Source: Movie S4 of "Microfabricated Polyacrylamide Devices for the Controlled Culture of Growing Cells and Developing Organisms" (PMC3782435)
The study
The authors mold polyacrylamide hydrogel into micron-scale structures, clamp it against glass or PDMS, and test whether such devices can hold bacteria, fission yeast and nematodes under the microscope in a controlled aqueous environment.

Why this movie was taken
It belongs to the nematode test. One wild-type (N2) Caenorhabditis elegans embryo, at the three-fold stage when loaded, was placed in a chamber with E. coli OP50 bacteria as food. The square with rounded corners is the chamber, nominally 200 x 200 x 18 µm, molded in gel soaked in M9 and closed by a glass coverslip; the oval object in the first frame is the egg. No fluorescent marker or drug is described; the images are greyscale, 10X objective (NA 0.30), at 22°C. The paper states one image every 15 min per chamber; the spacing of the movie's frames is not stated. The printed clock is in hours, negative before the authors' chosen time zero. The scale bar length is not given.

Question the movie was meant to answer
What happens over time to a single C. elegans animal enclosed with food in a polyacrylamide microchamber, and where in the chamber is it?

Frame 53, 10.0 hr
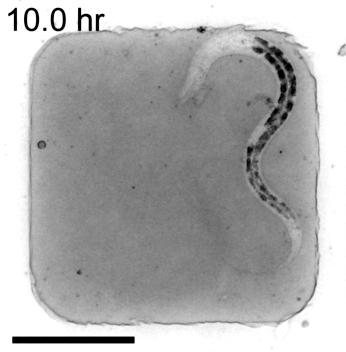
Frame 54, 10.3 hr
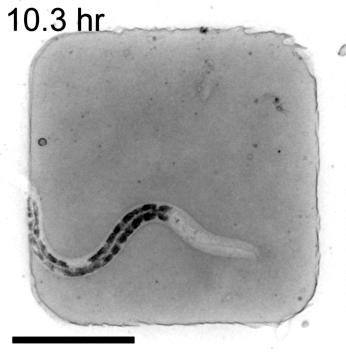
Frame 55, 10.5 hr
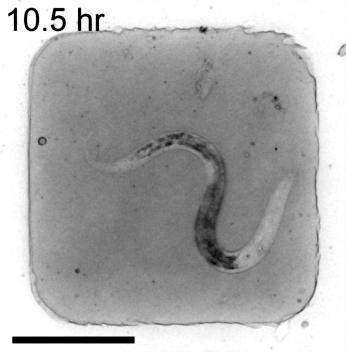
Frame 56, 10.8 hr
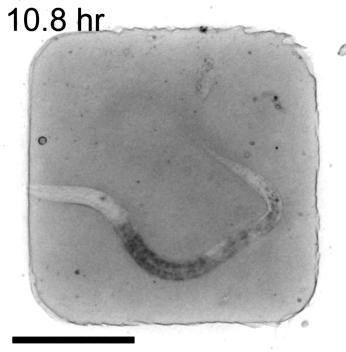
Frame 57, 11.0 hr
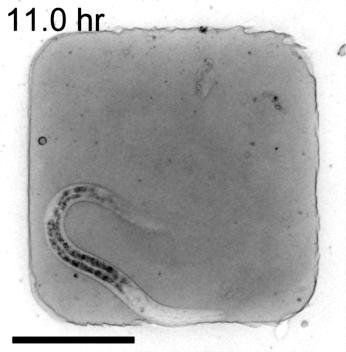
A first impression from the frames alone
Intestinal dark granules are lost within about 1.5 hr, beginning before the larva stops moving. Seen: large dark paired blocks at 10.3 hr look diffuse and paler at 10.5-10.8 hr, are sharp but small separate granules at 11.0 hr while the larva still changes place, and are nearly gone by 11.8-12.0 hr. Body outline and nearby debris stay sharp from 11.0 hr, so defocus is a poor explanation. Established: L1 lethargus stops feeding, and many intestinal nuclei divide without cell division around this time. Inference: the intestinal cells may use, release or remodel stored material on a molt-linked schedule, which would make granule fading an early label-free sign of the coming molt. Acute starvation or sickness could look the same, although the bacterial suspension does not visibly vanish.

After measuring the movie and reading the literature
Young worm's dark gut granules vanish before molting
In the one young worm filmed, the dark granules that had built up in its gut almost disappeared from view within about an hour as it entered the still, non-feeding state before its first molt.

This rests on one larva. No focus series, granule marker, second worm or food-removal control is available, so cause and mechanism are untested.

A C. elegans larva fills its gut as it feeds. Here the paired rows of dark blocks in the intestine darken from 3 to about 8 h after hatching, with ups and downs, and are still dark at 10.25 h. Then they fade, and quickly.

I straightened the intestine and measured its darkness against the same animal's clear head. In the anterior half, sharp frames give 0.557 at 10.25 h, 0.324 at 11.0 h, 0.143 at 11.25 h and 0.040 at 12.0 h; the posterior half falls too, but only after 11.0 h. Solid blocks become small separate granules, then a faint stipple. The head changes little and two static particles stay sharp, although two others, one beside the worm, were less steady.

Two parts of the first reading need correcting. The pale, smeared gut at 10.5-10.8 h is mostly blur: a frame at 9.0 h looks the same and the blocks return, and blurring the 10.25 h frame nearly reproduces both. And the onset before stillness is weak. The 11.0 h value is only just below earlier fluctuations (as low as 0.384 at 8.25 h), and the paper's plot starts lethargus for this animal at about 11 h. The loss is clear from 11.25 h, when the mid-body is already fixed in place. The scoring is partly circular, since the authors used falling body contrast as one mark of lethargus.

The animal was not dying: it finishes lethargus and molts. The authors explain lower contrast by new cuticle; a cuticle covers the whole worm, whereas the head barely changed. I infer that material in the intestine was lost or broken up, but a larva that settles or rolls could also lose granule contrast at this low aperture.

What material is open. Fat falls in L4 lethargus faster than hunger explains, and ATP falls in L1 lethargus (PMC7173979). Yet a dark-field study found that L1 scattering comes mainly from lysosome-related granules, that L1 larvae hold little stainable fat, and that scattering rises near L1-L2, perhaps even during lethargus (PMC5473760). This animal shows the opposite at lethargus entry.

So the fading is real in the pixels, visible but uncommented in Fig. 5A, and fits a known kind, store use in lethargus. What is left as new is the live L1 time course, in 1 of 1 animal; none of the 3 other movies shows a worm.

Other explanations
Probabilities overlap, since several can act together.
1. Defocus or motion blur. Explains nearly all of f55-56 but not f57-61, where ring, dot and body outline are sharp. About 5% for the whole effect.
2. Optical change rather than loss: the worm settling at another depth, rolling, or new cuticle and fluid altering refraction. At NA 0.30 scattering contrast depends on depth, and static debris may lie in another plane. The authors attribute lower body contrast to new cuticle; the body outline also becomes more visible in the late frames, which fits some optical change. Against: the head hardly changes, and blocks turn into small dots before vanishing. About 25%; not testable without a focus series.
3. Fasting alone: feeding stops in lethargus and granules are used up. PMC7173979 says L4 lethargus loss exceeds fasting, but this was not tested here. About 25% as sole cause.
4. Dying or sick animal. Against: Fig. 5B shows lethargus ending in a molt and length points to about 17 h. Under 5%.
5. Granules scattered by intestinal nuclear divisions. Synchrony at the first molt is stated in a search abstract only (PMC3941528). Could break up blocks but not remove scattering. About 10% as a contributor.
6. Emptying of food from the lumen. Against: the dark blocks flank a paler central line. About 5%.

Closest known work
Nearest: PMC7173979 (opened): fat stores (Oil Red O, triglyceride) fall in L4 lethargus faster than in fasted awake animals; ATP falls in L1 lethargus; a dense intestine correlates with fat. Same: store loss tied to lethargus. Differs: mainly L4, stained or pooled animals.
PMC5473760 (opened): label-free scattering in groups of larvae. Same: optical reading of larval gut granules. Differs: scattering rises steeply near L1-L2, 'perhaps even during lethargus', with L1 scattering from gut granules; this one animal shows the reverse at lethargus entry.
What is left as new: the live, label-free time course of near-complete loss of intestinal contrast in a single L1 at lethargus entry (1 animal).
PMC3782435 (source, opened): shows it in Fig. 5A without comment.
PMC5512614 (opened): later microchamber method, growth pauses before molts; no granule result in the passages read.
PMC4237402 (opened): lipid metabolic genes among the down-regulated in lethargus; no granule imaging found.
PMC4729119 (opened) and PMC9129049 (opened): intestinal granule classes and endomitosis; no molt-timed granule loss found in the passages read.

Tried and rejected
Automatic segmentation with integrated darkness lost the pale intestine after 11.25 h and joined walls to the worm; replaced by traced midlines. The first tracing ran off-centre in f57-61 and was repeated with automatic re-centring. Blur: accepted for f55-56, rejected for f57-61. Death: rejected by Fig. 5B. Food loss: outside the chamber is saturated at 255, so bacterial density cannot be calibrated; the chamber brightens from about 105 to 135 grey levels around 5-6 h, long before the gut change, so food depletion is neither shown nor excluded. Other movies: no worms. Ten literature searches found no report of a live L1 granule time course at lethargus; searches match titles and abstracts only.

